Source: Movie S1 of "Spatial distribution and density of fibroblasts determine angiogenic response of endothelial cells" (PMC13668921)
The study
The authors co-culture human umbilical vein endothelial cells (HUVECs) and human lung fibroblasts in fibrin gel, in separate parallel channels of a PDMS microfluidic device, and vary fibroblast density and the distance between the two cell types.

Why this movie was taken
It is a test of the structures formed by the endothelial cells after 4 days in the device. The sample was stained with Alexa Fluor 488-phalloidin (F-actin). Medium was then removed from the two reservoirs on the HUVEC side, and a suspension of 1 µm fluorescent polystyrene beads in PBS was added to one of them only, so that beads enter from the medium channel beside the HUVEC channel. Actin and beads both appear green: fibrous or sheet-like signal is stained cells, small round dots are beads. The device contains micro-posts and channel walls, but none are labelled in the frames, nor are the channels. Single confocal view, 19 frames; frame interval not stated. Scale bar 100 µm. The exact cell densities and gel width for this sample are not stated.

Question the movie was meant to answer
Where are the beads relative to the stained cell structures, and do they move, and if so along what paths?

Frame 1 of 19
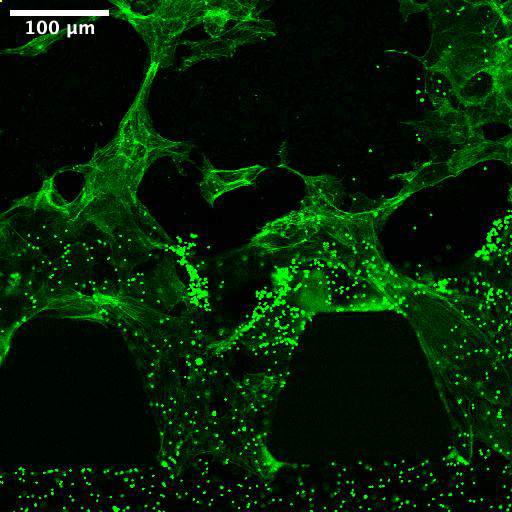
The stained cells, mainly endothelial but possibly including fibroblasts, which phalloidin also labels, have built a branching network in the fibrin. The question is whether it encloses open, perfusable lumens. In such co-cultures, fibroblasts secrete growth factors and matrix proteins that help HUVECs sprout, join and hollow out tubes. Phalloidin shows the actin scaffold: broad, thin sheets near two dark, blocky shapes, probably micro-posts, narrow into cords rich in aligned stress fibres that bridge toward a second sheet farther from the bead-filled strip, probably the medium channel. Phalloidin staining normally requires fixation, so the cells are probably dead and any motion would be passive. Adding bead suspension to one of two emptied reservoirs should drive fluid mainly along the medium channel toward the other, and only secondarily into whatever opens off it. Fibrin pores are of micrometre order (1.7 µm on average in one gel, PMC4538789), close to bead size, so fibrin should hinder the beads and long travel would favour lumens, gaps or torn gel.

Beads have already passed between the posts and lie over the actin-rich sheets. They pack densely along a few cell borders, where the path probably narrows or ends, or where they stick. The dark areas between branches, probably fibrin, hold few beads, yet some have reached the distant sheet, suggesting some route to it. One optical plane cannot show whether beads are inside a lumen or merely above or below cells, and a still frame cannot show flow.

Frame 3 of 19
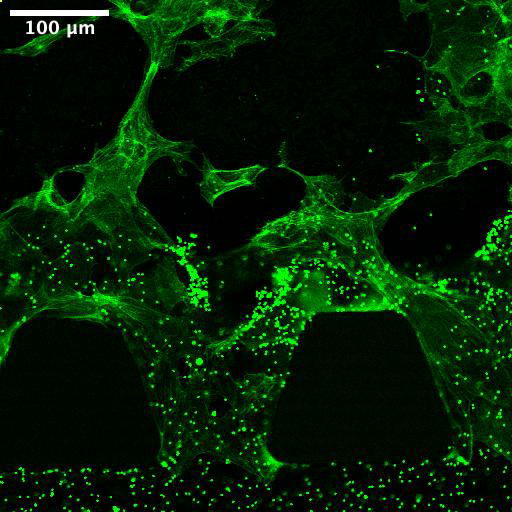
Fluid is flowing along the medium channel past the endothelial tissue. About a quarter of the beads seen in the channel move between frames, all in one direction, from the post nearer the long cord toward the post nearer the strand, mostly at about 1–5 µm per frame. That shared direction rules out Brownian wandering alone and fits drainage from the bead-loaded reservoir toward the emptied one. The other channel beads stay put, probably settled or stuck.

The network itself holds its shape: cords, sheets and actin bundles stay where they were, as expected if the cells were fixed before staining. Most beads within it are stationary too, including the dense clusters along the cell borders and the few beside the distant sheet. A free 1 µm bead in water would wander by roughly a micrometre each second, so these are probably held by cells, fibrin or the device floor and mark where beads went earlier.

One bead over the sheet behind the post nearer the long cord has shifted about 2 µm downstream, too little yet to call flow. No bead travels along a cord toward the distant sheet, so flow through a connected lumen remains unshown.

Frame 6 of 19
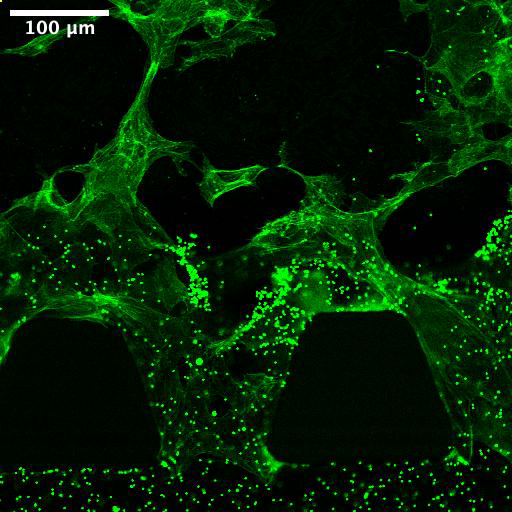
The channel flow continues and the edge of the endothelial tissue helps shape it. At the mouth of the gap between the posts, the sheet ends in a concave, actin-lined free edge. Channel beads rise toward this recess on its upstream side and sink away on its downstream side, so the current bows into the mouth rather than visibly passing through the tissue.

Inside the tissue most beads remain fixed, but a few creep. In the dark hollow beside the post nearer the strand, several sharp beads move about 2–5 µm, all in the channel's downstream direction, while neighbours stay still; two beads over the sheet behind the other post move 2–3 µm the same way. Slow flow parallel to the channel would explain this better than random wandering. In the gap itself the few displaced beads share no direction.

The clusters on the cell borders are not visibly gaining beads, and those near the distant sheet have not moved or multiplied.

The dark pocket between the two bead-lined borders contains faint, blurred beads and is bounded on its far side by a dim actin edge. It is probably a cavity extending above or below this plane, perhaps a lumen mouth, but an open gap in the gel would look similar without a depth series.

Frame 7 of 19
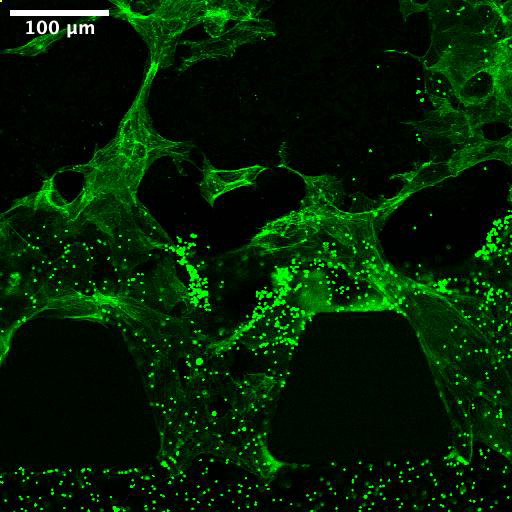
The endothelial structures remain a static scaffold beside a moving stream. In this single step, traced channel beads again nearly all advance downstream, typically by 2–3 µm and some by about 5 µm, along paths that bend toward and then away from the gap mouth. A row at the post edge persists among them. Mobile beads thus pass immobile ones in the same channel, so some beads have settled or stuck even where fluid clearly moves.

Around the far corner of the post, nearly every bead keeps its position relative to the actin bundles, including those crowded on the cell border. One step is too short to show much of the slow creep in the hollow. The faint, blurred beads in the pocket between the two bead-lined borders also hold their places. They are therefore probably attached to gel or cell surfaces at another depth, rather than drifting through open fluid.

The contrast suggests that the channel carries most of the flow while most beads are trapped once they enter the tissue. Still beads do not prove still fluid, though, because a stuck bead cannot report a weak current.

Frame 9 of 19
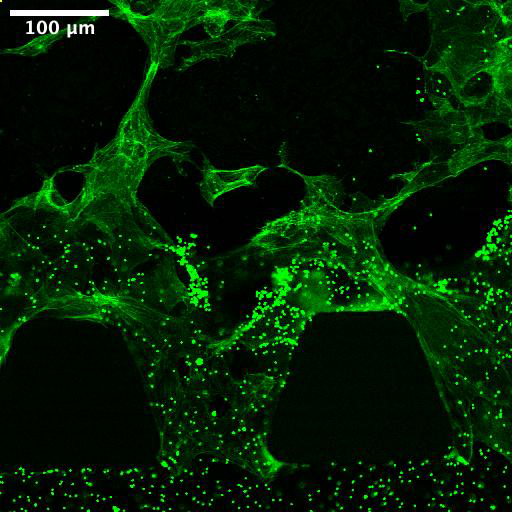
The endothelial network shows no flow along its cords, although the channel stream keeps moving the same way at about 3 µm per frame. Beads on the sheets, along the crowded cell borders and near the distant sheet mostly keep their positions, and no cluster visibly grows.

The hollow beside the post is not wholly still. Most of its beads are fixed, but several now lie about 3–6 µm downstream of where they began. It therefore probably contains some open fluid rather than only fibrin, and the fixed beads probably rest on gel, the device floor or weakly stained cell surfaces. Movement parallel to the channel does not show that the space is a lumen.

Where beads stop is also informative. Many lie on the sheet at the base of the long, stress-fibre-rich cord, but almost none continue along the cord itself. It may be a solid bundle of cells, or its lumen may be closed, out of plane or never reached by the pressure. The strand leading to the distant sheet also carries few beads, so their route there remains unclear.

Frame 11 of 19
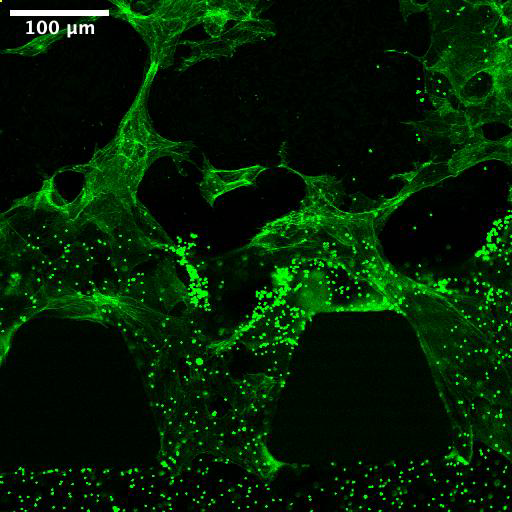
The channel stream still runs past the endothelial scaffold in one direction, at about 2–3 µm per frame. At the gap mouth, one bead rises toward the recess while another descends along the far side of the concave cell edge, so the flow rounds this edge and returns to the channel. The easiest path for fluid is probably along the channel to the other emptied reservoir, leaving little flow into dead-end branches. Still beads in the network therefore do not rule out lumens.

The crowded border clusters keep their outlines, and the long cord and the strand toward the distant sheet gain no visible beads. Over the sheet behind the post nearer the long cord, two beads have each moved about 8 µm downstream since the start, among fixed neighbours.

The fixed beads still mark surfaces. In the hollow beside the post, they form an arc along the overlying sheet and line one side of a diffuse, rounded body, probably a cell or cell fold curving out of focus. They may have collected against the wall of an open space, either a lumen or a gap where cells pulled away from fibrin.

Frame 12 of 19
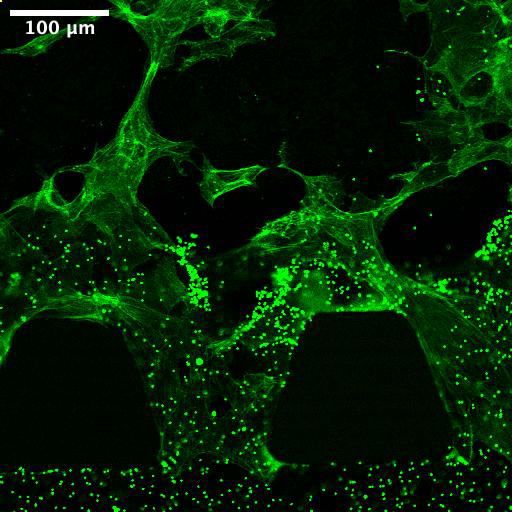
The endothelial network stays unchanged while the channel stream carries beads past it, again mostly by 1–5 µm in this step and nearly all downstream. The border clusters, the arc in the hollow beside the post and the beads near the distant sheet keep their arrangement, and neither the long cord nor the strand visibly gains beads.

The actin gives no sign of remodelling or of a change in focal depth: the lip along the post edge flickers by a few per cent, within its variation through the run so far, while the sheets and fibres keep their brightness and sharpness. This is what fixed cells should do, and it means that steadily displaced beads are moving rather than merely entering or leaving focus.

In the hollow, one bead has begun to separate from a stationary neighbour, moving about 2 µm downstream. That one bead moves while the next does not suggests sticking and release on a surface within slowly moving fluid, although a small difference in depth could also explain it.

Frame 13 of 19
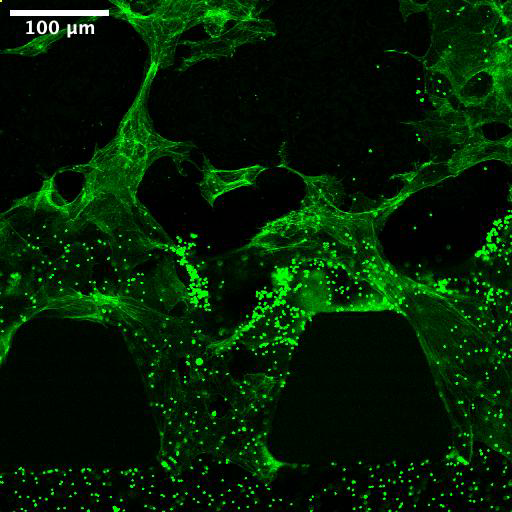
Channel beads keep moving downstream past the endothelial tissue by about 2–3 µm in this step, descending along the far side of the gap mouth as before. The network and most beads trapped in it do not change: the border clusters, most beads lining the hollow beside the post and the few at the distant sheet keep their arrangement. The separating bead in the hollow gains roughly another 2 µm downstream.

The clusters end abruptly where fibrin or the dark pocket begins, with few sharp beads beyond. One possible explanation is filtration: early fluid may have seeped into the fibrin while its small pores held the beads back along the cell borders. Adhesion to cell edges, or settling in corners of an open space, would look similar. Because the clusters do not visibly grow, any seepage now delivers too few beads to detect, and connected lumens remain unproven.

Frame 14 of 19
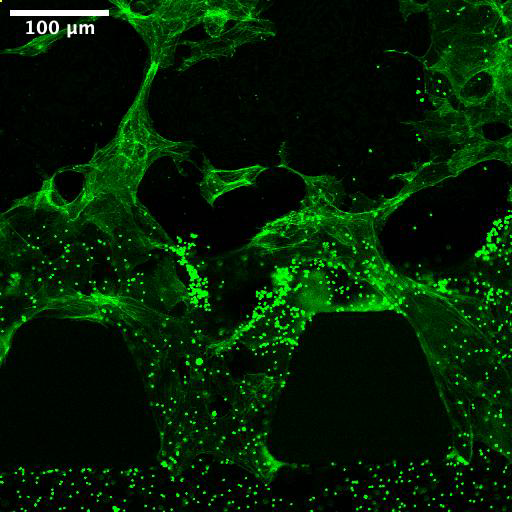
The strand of the endothelial network again carries no visible bead flow, although the channel stream continues downstream. Beads on the strand toward the distant sheet, at that sheet's edge and in the crowded cluster across the dark oval gap all keep their places. Even the few isolated beads inside the gap, away from any stained cell, do not wander. Something is therefore probably holding them, either fibrin or a device surface, so this gap does not behave like an open, fluid-filled lumen at this plane. How they arrived is unclear; a tear or soft pocket in the gel could have let them in.

The hollow beside the post behaves differently. There the separated bead gains about another 2 µm downstream while most neighbours stay fixed, so part of that space is probably open to slow flow parallel to the channel. The actin of the sheet beside the strand and of the lip on the post shows no trend.

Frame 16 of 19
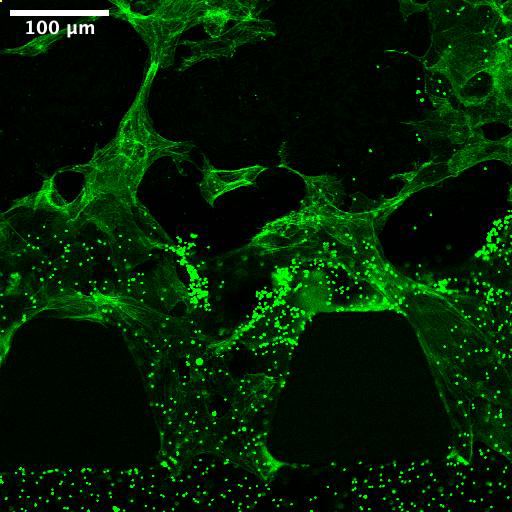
The endothelial network still shows no bead transport along its branches. The same isolated beads remain in the oval gap, and neither the strand toward the distant sheet nor the crowded cell borders visibly gain beads. Motion continues where it has been: channel beads advance about 2–3 µm per frame and again curve down past the gap mouth, and a few beads over the sheet behind the post nearer the long cord edge 1–2 µm the same way. The small dark opening beside the bead-lined border near that post is unchanged, so no hole is forming.

Where the strand borders the oval gap, its cells have a smooth, concave edge traced by actin. In other cells, contractile actin arcs support such free edges between anchor points, so these cells probably pulled on their attachments before fixation. That favours the gap being a space between branches rather than a lumen, although a tube wall in section could look similar.

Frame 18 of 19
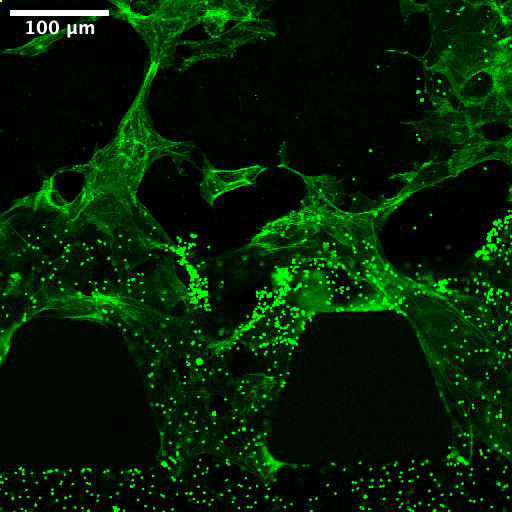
The channel stream is still running past the endothelial network, typically at about 3 µm per frame, so the immobility of beads deep in the tissue cannot be explained simply by flow having stopped everywhere. The bead-lined borders, the isolated beads in the oval gap and those near the distant sheet all hold position. The lead bead in the hollow beside the post moves another 2–3 µm downstream, and a bead over the sheet behind the other post about 2 µm. The rounded body and the actin lip show no clear change.

Where the far beads sit argues against simple delivery through a tube. Several lie in the dark space outside the strand or just beyond the ragged edge of the distant sheet, rather than lined up between the strand's actin borders. They probably arrived outside the cells, along a gel-device interface or a tear, although a leaky lumen or one out of plane could also release them there.

Many channel beads also keep their places while others pass between them, so stuck and carried beads coexist even in the fastest visible flow.

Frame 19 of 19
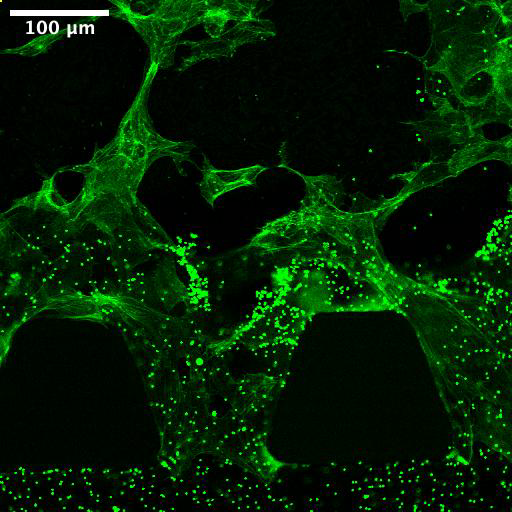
The endothelial network ends the recording as a static scaffold beside a stream that still moves downstream in the medium channel. Most beads in the tissue stay lodged: the bead-lined borders, most beads in the hollow and most single beads over the sheet between the posts keep their places. A small minority have crept downstream since the start, by up to about 14 µm over the sheet behind the post nearer the long cord and up to about 16 µm in the hollow. Beads near the gap mouth have also crept about 8–11 µm, probably dragged over or just above the cells.

Near the post corner, fixed beads ring a bare patch roughly 10–15 µm across. They may have settled around a cell's nuclear bulge, although a small opening seen in section could look similar.

The bead distribution and the creep show that fluid reaches the tissue between and behind the posts, but its visible movement runs parallel to the channel, and no bead advances along the long cord or the strand. Open, connected lumens remain possible but unproven without depth images or a bead path through a branch.

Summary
By day 4 the stained cells, mainly HUVECs but possibly including fibroblasts, form a branched tissue in fibrin. Fibroblast factors are known to support such growth in similar co-cultures. Actin-rich sheets attach around two probable micro-posts and narrow into cords, where aligned stress fibres suggest the cells had pulled against their anchors. Phalloidin staining normally requires fixation, so the network probably acted only as a passive scaffold, and its actin shows no sustained change from frame 1 to 19.

Beads had already entered by frame 1. They lay over the sheets between and beyond the posts and crowded along certain cell borders; a few sat about 350–450 µm from the probable medium channel. Fluid flows along that channel throughout: about a quarter of its visible beads move, essentially all in one direction, from the post nearer the long cord toward the post nearer the strand, mostly at 1–5 µm per frame (interval unknown). Their paths bow into the mouth of the gap between the posts, round the concave cell edge and return to the channel. Within the tissue roughly nine in ten beads stay put, but a small minority creep about 5–16 µm in the same direction over the run.

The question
The movie answers where beads are and how they move in this plane. They are abundant in the medium channel and over nearby sheets, dense along a few borders, rare on the long cord and the strand, and few at the distant sheet. They move in curved, roughly parallel paths along the channel, and much more slowly in the same direction over the sheet behind one post, in the hollow behind the other and at the gap mouth. Few beads in the gap itself move, without a common direction. Clusters and far beads are stationary, and none is seen travelling along a branch toward the distant sheet. The main path is therefore channel flow past the tissue, probably from the loaded reservoir to the other. One plane cannot place beads inside a lumen rather than above, below or beside cells. Perfusable lumens are neither demonstrated nor excluded; a low pressure drop across the tissue, blockage or sticking could each immobilise beads there.

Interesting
1. Several beads in the hollow behind one post creep downstream while close neighbours stay fixed (frames 1–19). Some open fluid there, linked to the channel, is likely; whether it is a lumen, a gap between cells and gel, or a space along the device wall is uncertain. A depth series with faster imaging, and reversing the reservoir pressure, would test this.

2. Beads crowd along borders facing the dark pocket (all frames) without visibly accumulating further. Fibrin may have filtered them from seeping fluid, or they may have adhered to cell edges. The crowding is certain, its cause is not. Film bead entry in depth with labelled fibrin, and compare non-adhesive beads.

3. An actin-rimmed opening about 30 µm wide interrupts the sheet at the base of the long cord and contains no visible beads (frames 1–19). It could be a fibrin-filled gap between branches or a lumen in section. I favour a gap, with low confidence. Depth imaging with VE-cadherin and a basement-membrane or luminal marker would distinguish them.

4. A small, pointed actin-rich structure sits between the main branches, almost isolated in this plane. It could be a detached cell, a fibroblast, or part of a branch passing through the plane. CD31, a fibroblast marker and a nuclear stain in a depth series would test this; live imaging before fixation would show whether it had separated or was joining.

